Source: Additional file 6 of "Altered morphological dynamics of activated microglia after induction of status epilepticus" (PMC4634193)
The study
The authors give mice kainate injections to induce a prolonged seizure (status epilepticus), or PBS as control. 48 h later they cut acute hippocampal slices and film microglia by time-lapse two-photon microscopy, undisturbed or after a local stimulus (a laser lesion or a pipette with a purinergic agonist).

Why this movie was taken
It is the kainate example of the laser-lesion test; a separate movie shows a control animal. The slice is from a male CX3CR1 +/eGFP mouse, in CA1 strata radiatum/lacunosum-moleculare, at least 50 µm below the slice surface. Microglia express GFP (shown in grey). The red square marks the lesion site (1.6 × 1.6 µm). Single panel; each frame is a maximal intensity projection over a 10 µm stack. The printed clock is in minutes and seconds, 00:30 to 08:25 (20 frames, about 25 s apart if evenly spaced); the lesion's exact time on this clock is not stated. Scale bar 10 µm; pixel 200 nm.

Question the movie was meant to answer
What, if anything, do microglia in a kainate-treated slice do after a small laser lesion, when and where?

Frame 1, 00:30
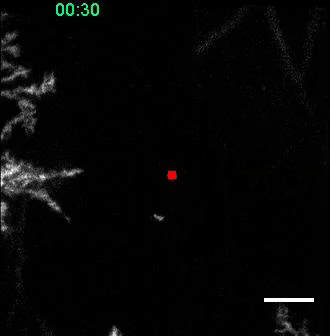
Microglia survey the neuropil of CA1 strata radiatum/lacunosum-moleculare with motile, actin-driven branches. Only these cells express the CX3CR1-driven GFP, so the dark expanse is probably unlabelled dendrites, axons and astrocytes rather than empty space. In other work, damaged cells release ATP, and astrocytes may amplify it. ATP and the ADP formed from it act on microglial P2Y12 receptors, and nearby processes extend up the gradient while the soma stays put. The lesion tests whether microglia 48 h after kainate-induced status epilepticus can still detect such a point source, and how fast and from how far they answer.

At this moment no microglial process contacts the lesion site, and none is visibly gathering around it. The nearest substantial arbor enters from one side, with a thick, bright trunk that probably lies close to a soma outside the field. It sends out two tapering branches, the nearer ending about 18 µm from the target, while stubbier, branched processes of the same or a neighbouring cell lie farther along that edge. A small isolated GFP-positive piece about 9 µm from the site is probably a process tip crossing the 10 µm stack. Other processes only just enter the field at its far margin. One branch already points roughly at the target, but a single frame cannot show whether it is responding, since the lesion's time on this clock is not given.

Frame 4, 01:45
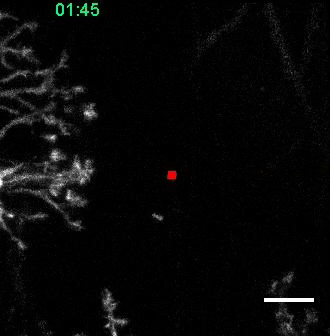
The microglia are now answering the lesion: processes from at least three directions extend toward it at once, which random surveillance would hardly produce, so the damage signal has probably already spread more than 25 µm. P2Y12-driven actin assembly at the tips is the likely engine. The branch nearest the target barely advances at first, then its tip broadens into several bulbous projections, about 15 µm away. The neighbouring arbor catches up: its front moves from about 30 to 19 µm, roughly 8 µm/min if the leading bulb belongs to it, and a process at another margin extends about 7 µm.

Behind these swollen tips the shafts are thin, and the thick trunk now resolves into several strands, suggesting that membrane and cytoplasm are being shifted forward. Bulbs that look detached probably connect outside the stack. No process has reached the lesion. The isolated piece beside it stays put, so my earlier reading of it as a motile process tip looks less likely.

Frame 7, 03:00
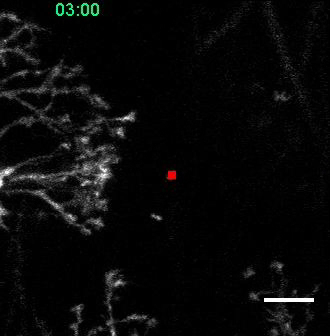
The microglia are now converging on the lesion as a coordinated front, so 48 h after kainate these cells still read direction from the damage signal. The nearest arbor's leading edge closes from about 15 to 11 µm, and its neighbour's tip from about 19 to 13.5 µm, or 3.5-4.5 µm/min. The bulbs spread into a broad fan of overlapping lamella-like ends, probably through branched actin driven by P2Y12, while the trunk base holds its place.

The neighbour's seemingly detached bulb flares, then draws out on a thin shaft, which supports a connection outside the stack. Microglia on other sides join in: one process closes from about 26 to 22 µm, another arbor puts forward new tips, and a bulb appears about 27 µm away on a previously quiet flank.

Short branches beside the trunk that do not face the lesion fade, perhaps retracting to supply membrane or leaving the stack. No process has reached the target, and the isolated piece remains still.

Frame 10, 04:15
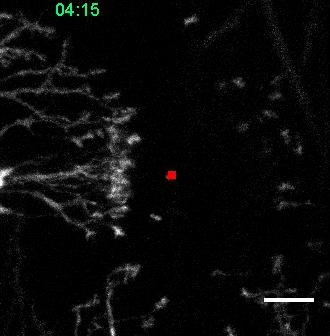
The microglia now surround the lesion from nearly all sides, so the damage signal has probably spread radially and is being read by several cells or arbors. On the previously quiet flank, where one bulb was visible, about ten GFP-positive tips now appear, mostly 17-27 µm from the target. They accumulate over successive moments and some have thin tails, so they are probably process ends entering the stack from above or below.

The nearest arbor's front closes from about 11 to 8 µm, near 2.5 µm/min and only somewhat slower than before. Its separate bulbs merge visually into a band facing the lesion, while the shafts behind stay thin, consistent with actin and membrane being concentrated at the tips. The neighbour's bulb closes from about 13 to 9.5 µm, but its former leading tip stalls, so each end is probably steered locally. Another process bends toward the lesion, from about 23 to 19 µm. None has reached it, and the isolated piece stays still.

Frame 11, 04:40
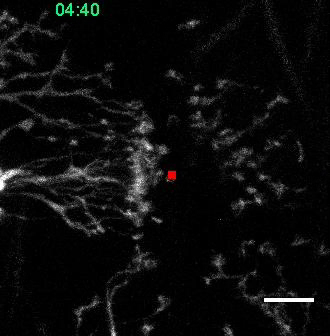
The microglial ring is much tighter at this clock time, but the recording probably pauses or refocuses here, so the step cannot be read as a burst of growth. All structures, including the isolated piece and the faint background fibres, shift together by roughly 0.6-0.8 µm, the trunk base brightens by about a quarter, and the GFP-positive area on the opposite flank jumps from about 27 to 95 µm², all in one 25 s step. Tips there rise from about 11 to 17, the foremost now about 10 µm away instead of 16.

The direction of the response still holds, because the gains exceed the common shift and come from opposite sides. The nearest arbor's dense band moves from about 11 to 7 µm, roughly three ordinary steps' worth, and faint ends project to about 2 µm from the target, though the marker hides any contact. Behind it, thin shafts lengthen while the trunk keeps its place, consistent with growth at the tips rather than migration of the cell. The process below extends from about 19 to 16 µm. A purinergic cue probably still guides all these tips, but nothing here shows that it strengthened.

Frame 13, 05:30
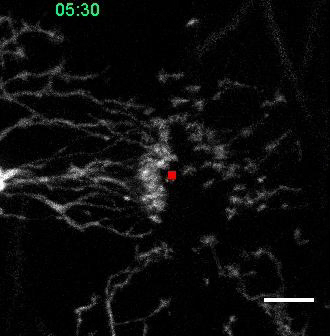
The microglia have nearly enclosed the lesion. By now their task is probably shifting from finding the source to packing process ends around it, as when processes seal off laser damage in other slices (PMC5783715). The nearest arbor's dense front moves in another 2-3 µm over 50 s, near 3 µm/min. That is its pace before 04:15, so the jump at 04:40 was probably a break in the recording rather than faster growth. Its ends crowd to about 1.5-3 µm from the target; contact remains unproven.

On the opposite flank, a bulb appears about 5 µm away and then lies about 3.5 µm away, well ahead of its neighbours, probably arriving partly from another depth. Other ends there remain mostly 7-13 µm out. The two fronts almost join in an arc along one side, while the opposite side stays open: two processes there extend to about 15 µm, one gaining nearly 5 µm. Distance and local branch supply probably explain this lag.

A shaft now visibly reaches a tip that had looked detached, supporting out-of-stack connections. The isolated piece, still in place, is met by the edge of the advancing front.

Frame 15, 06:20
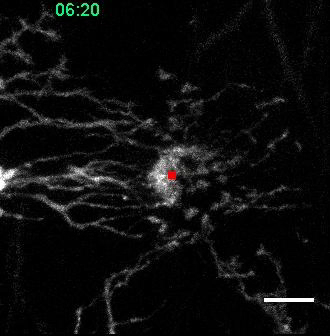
The microglia now reach the lesion in projection, so the response passes from approach to enclosure. Within 25 s the nearest arbor's dense front touches the marker, and by 06:20 it wraps past it and joins ends from the opposite flank in a curved cap. Overlap through 10 µm of depth does not prove contact. A dark gap about 3 µm wide remains beside the site, possibly damaged or unlabelled tissue being walled off.

The open side is filling: one process closes from about 15 to 11 µm, another from 15 to 13 µm, and a bulb appears about 8.5 µm away. Meanwhile, two branches not facing the lesion shorten, one by about 5-6 µm and the other by about 3 µm, strengthening the idea that microglia withdraw elsewhere as they commit material here, probably through local actin disassembly.

The front's edge, which met the isolated piece by 05:30, has moved on and left it about 9.5 µm from the site. A process tip answering the same cue would probably have advanced too, so the piece is more likely a static fragment or a segment of process running through the stack.

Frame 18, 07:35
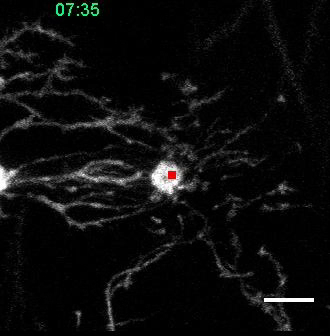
The microglia now compact their enclosure, turning the loose cap into a dense ball over the lesion. By 06:45 faint curved processes close around the dark gap beside the site; by 07:10 the gap is gone and the roughly 11 µm crescent has drawn into a mass about 6-7 µm wide, which then only rounds up slightly. My suggestion that the gap was tissue being walled off now looks less likely. Actomyosin contraction and stacking of process ends probably concentrate the GFP. Lesions can autofluoresce, but this signal arrived with the advancing front.

On the opposite flank, blurred ends resolve into thin strands aimed at the ball, and the bulb on the formerly open side is replaced by fine arcs, so the shell may stay lopsided, fed mainly by the nearest arbor. There, a fork's off-target branch withdraws while its sibling reaches the ball's edge, and another branch facing away nearly disappears, further evidence of selective retraction.

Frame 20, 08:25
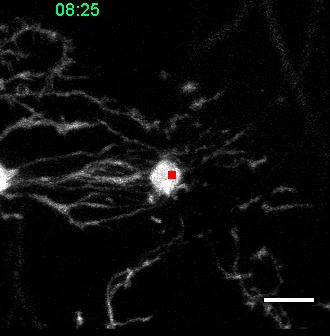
The microglia have stopped advancing and now hold a stable, compact enclosure, so the response has probably passed from recruitment to maintenance. The ball over the lesion stays about 6-7 µm wide with almost unchanged GFP signal, while its fuzzy surround clears, perhaps as loose ends are incorporated or withdrawn. Thin strands from the nearest trunk still run to it, supporting a lopsided shell fed mainly by that arbor.

Elsewhere, the thin link from the processes below fades away, and the opposite flank's ends thin without closing in; GFP signal on that side drops by about 40% from 07:35. The isolated piece and the background fibres do not dim, so bleaching or a general loss of focus is unlikely, and these processes are probably withdrawing or leaving the stack. The damage cue may be waning or shielded.

Meanwhile, a branch in the far arbor bends and extends, closing a loop in projection by 08:00, and a side branch from the lower process lengthens by 1-2 µm away from the lesion. This weakens my idea of general off-target withdrawal and suggests surveillance continues. Thus, microglia in this kainate-treated slice detect and enclose a small lesion within this recording; one movie cannot show whether they do so differently from controls.

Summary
Microglia monitor CA1 neuropil with actin-driven processes. In other work, injured cells release ATP; ATP and the ADP formed from it act on P2Y12 receptors, steering process tips while the soma stays put. Outgrowth to laser damage needs P2Y12 (PMC5783715) and actin remodelling (PMC7769883). Here, at 00:30 no process had gathered near the lesion, and the nearest branch ended about 18 µm away. By 01:45 tips from several directions had swollen into bulbs and were extending. By 03:00 they formed a fan about 11 µm out, and by 04:15 many tips had appeared on the opposite flank. The nearest arbor's front advanced mostly at 2-4 µm/min. The large step at 04:40 coincides with a shift and brightening of the whole field, so it is probably a pause or refocus in the recording, not a surge. The trunk stayed anchored, so processes grew rather than cells migrating. Around 06:00 the front reached the lesion in projection, and by 06:20 a curved cap surrounded much of it. By 07:10 the cap had condensed into a ball 6-7 µm wide, which persisted to 08:25 while many surrounding tips thinned or disappeared.

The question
In this slice, microglia extend processes toward the lesion from nearly all sides, some from more than 25 µm away, and enclose it in projection. Directed growth is clear at 01:45 and 03:00, convergence from opposite flanks by 04:15, arrival around 06:00, the cap at 06:20, and the compact ball from 07:10 to 08:25. The movie answers what, where and in what order clearly, but when only partly. The companion control movie counts from the lesion; if this clock does too, arrival took about 6 min, or longer if time was lost at 04:40. Projection through 10 µm cannot prove contact or a complete shell, and receptor involvement was not tested. The control slice shows the same sequence of bulbous tips, converging fronts and compact ball, complete by about 06:00, so this sequence is not peculiar to kainate. Its somata lie closer to the lesion, so the two movies cannot rank speed. In other work, status epilepticus raised process speed toward ATP from 2.7 to 4.4 µm/min (PMC6498419).

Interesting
1. Arrival and compaction look like separate steps. An open cap at 06:20 becomes a dense ball by 07:10, and the control does likewise, perhaps by actomyosin contraction, adhesion between tips, or continued packing. The change is clear, its cause uncertain. Blebbistatin applied after arrival, with F-actin imaging and full z-stacks, could separate these.

2. Recruitment is radial, but the final ball appears fed mainly by the nearest arbor, while opposite-flank ends thin without closing in, although static landmarks do not dim. In the control, strands run to the ball from two flanking cells, so the asymmetry probably reflects where the cells lie. Early arrivals may shield or degrade the cue, or later processes may leave the stack. I am moderately sure of the asymmetry. Larger volumes, an extracellular ATP sensor, and ablating the leading processes could test whether the laggards then advance.

3. Tips are bulbous while advancing, whereas many later resolve into thin strands. At 08:25 a far branch has closed a loop in projection and another extends away from the lesion. Growth programmes may be set branch by branch, with surveillance continuing. I have low confidence; branch tracking with P2Y12 block, and separately with THIK-1 block, which curbs surveillance but spares outgrowth to damage (PMC5783715), could test it.

